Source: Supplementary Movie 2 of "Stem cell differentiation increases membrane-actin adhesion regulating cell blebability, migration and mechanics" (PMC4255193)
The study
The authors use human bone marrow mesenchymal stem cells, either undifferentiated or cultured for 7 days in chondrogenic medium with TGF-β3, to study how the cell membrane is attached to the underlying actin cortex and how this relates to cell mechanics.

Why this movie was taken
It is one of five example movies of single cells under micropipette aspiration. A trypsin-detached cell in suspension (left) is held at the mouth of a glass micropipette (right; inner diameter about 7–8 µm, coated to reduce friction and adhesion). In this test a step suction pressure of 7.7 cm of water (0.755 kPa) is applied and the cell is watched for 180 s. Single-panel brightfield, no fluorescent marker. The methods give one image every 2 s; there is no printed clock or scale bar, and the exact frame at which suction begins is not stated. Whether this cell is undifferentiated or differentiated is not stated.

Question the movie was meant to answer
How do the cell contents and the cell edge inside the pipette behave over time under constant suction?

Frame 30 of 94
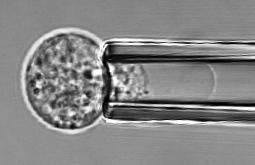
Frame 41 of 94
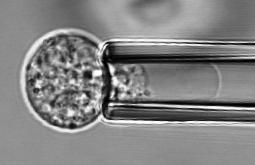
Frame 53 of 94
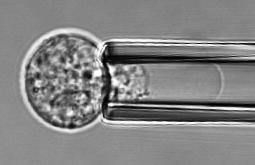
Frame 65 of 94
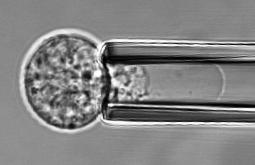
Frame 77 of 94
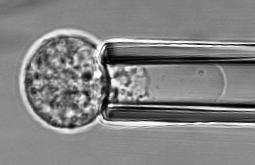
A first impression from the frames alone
Granules leak into the bleb only after its growth has nearly stalled. Seen: the bleb stays visibly clear through the fast-filling phase. A first pale granule lies just past the arc around frame 51, and several follow from about frames 56-59, when the front gains only about 0.3-0.5 µm in 24 s. Known: flow through a sieve pushes particles hardest when flow and pressure drop are greatest, which was in the first 20-30 s. Inference: the late leak is not simple pushing through existing pores. Gaps probably open later as unattached cortex turns over or loses filaments, so the delay could measure the lifetime of an abandoned cortex.

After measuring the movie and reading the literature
Granules enter one stalled bleb late
In one suctioned stem cell, no free granule was detected in the clear membrane bubble for about 90 seconds while most of its fluid entered; granules then appeared, mostly beside a corner of the old cell edge, once growth had almost stopped, for a cause that is untested.

The cause of the late granule entry could not be tested: there is no actin or granule label, and only one of the five movies shows a single stalled clear bleb. What follows is one event in one cell.

The event itself is sound. The membrane leaves the cortex by about frame 4 and a clear bleb runs down the pipette, leaving the old edge behind as an arc. A spot detector gives two border hits in frames 7-49 and 81 detections in frames 50-94. Pasted real granules are nearly always recovered in early frames, although the palest could not be tested, and the lumen beyond the bleb stays empty. By eye the first free granules are at frames 50-51, about 90 s after detachment. By then the front has slowed from about 0.29 to 0.024 µm/s (scale assumed). Entry therefore does not follow inflow in this bleb.

The reader's explanation, that abandoned cortex loses filaments and gaps open, is possible but not shown. I favour a local version: the lower foot of the arc is irregular from frame 5, with a jiggling granule cluster by frames 11-15, and 27 of 36 near-arc detections are on the lower side, against about 16 expected for even rows (repeats included). The arc otherwise persists.

Several measurements weaken this. Nine near-arc detections, some of the earliest among them, are not on the lower side. Foot texture does not rise with leakage. Foot fluctuation is 3.0-3.4 at the beginning, dips, and its clean rise before onset is only 2.84 to 3.49; the later rise to 5 includes leaked granules, and the arc creeps toward the fixed window. A stray cell passing at frames 35-43 may have been a trigger, although a second passage did not raise the spot rate. Rare chance release also remains open, since crossings were not counted.

No repeat was found in the four other movies, viewed by eye: one has no bleb, two keep blebbing, and one shows a stationary blurred ring that I do not count.

The source paper, as far as read, reports detachment, new cortex and actin turnover but not this entry; Supplementary Figs S4 and S6 were not opened. Old-cortex degradation after blebbing is described in Dictyostelium. What is left as new is the timing in one bleb.

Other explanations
1. Cortex turnover opens new gaps (first reader), about 20%. For: delay, lasting release, some spots away from the corner; paper's FRAP mobile fraction near 50% in attached cortex. Against: arc persists and the corner is irregular from frame 5. Untested: no actin label here.
2. Rare release with no change over time, about 15%. For: one cell, few independent granules, weak pre-onset trend. Against: 2 border hits in 43 frames v 81 detections in 45. No granule-level statistics, so not excluded.
3. Mechanical trigger, about 10%. A stray cell passes in frames 35-43, ending about 14 s before the first spot. Against: shaking in frames 12-18 released nothing, and a second passage (about 66-76) brought no clear jump in spots per frame (2.1 before, 2.1 during).
4. Granules present earlier but missed, or debris, about 3%. Against: pasted granules, empty outer lumen.
5. Inflow pushing as sole cause, about 2%. Against: front speed is about tenfold lower at onset. Earlier flow may have packed the foot.

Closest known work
Nearest opened: PMC4255193 (source). Same movie; reports detachment, new cortex at the bleb front, turnover of attached cortex. Left as new: timing of granule entry against front speed in one bleb.
PMC4769141 (opened, passages): same test and cell type, bleb described as a transparent extension, new cortex grows; no late granule entry in passages read.
PMC12699424 (opened, abstract-length text only): Dictyostelium old cortex is completely degraded while a new one forms. So a degrading old cortex is known; no granule timing in the text seen.
PMC7817837 (abstract seen in a check, not opened): expanding blebs have more disordered cytoplasm than retracting ones.
That blebs first fill with organelle-poor fluid is established knowledge, no primary paper opened. Six searches (24, 25, 31, 32, 34, 35) found no delayed granule entry; one returned only physics papers and coverage is open titles and abstracts.

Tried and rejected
Static texture at the foot: no rise tied to leakage, against opening. Motion-edge threshold: unusable before frame 29 because the front enters the window, later confused by granules. Granule MSD: provisional links only, D about 0.1-0.2 µm²/s with little growth over lag, so slow or confined motion and no firm value. Debris, missed granules: rejected by controls. Not done: granule identities, detector on the other movies.

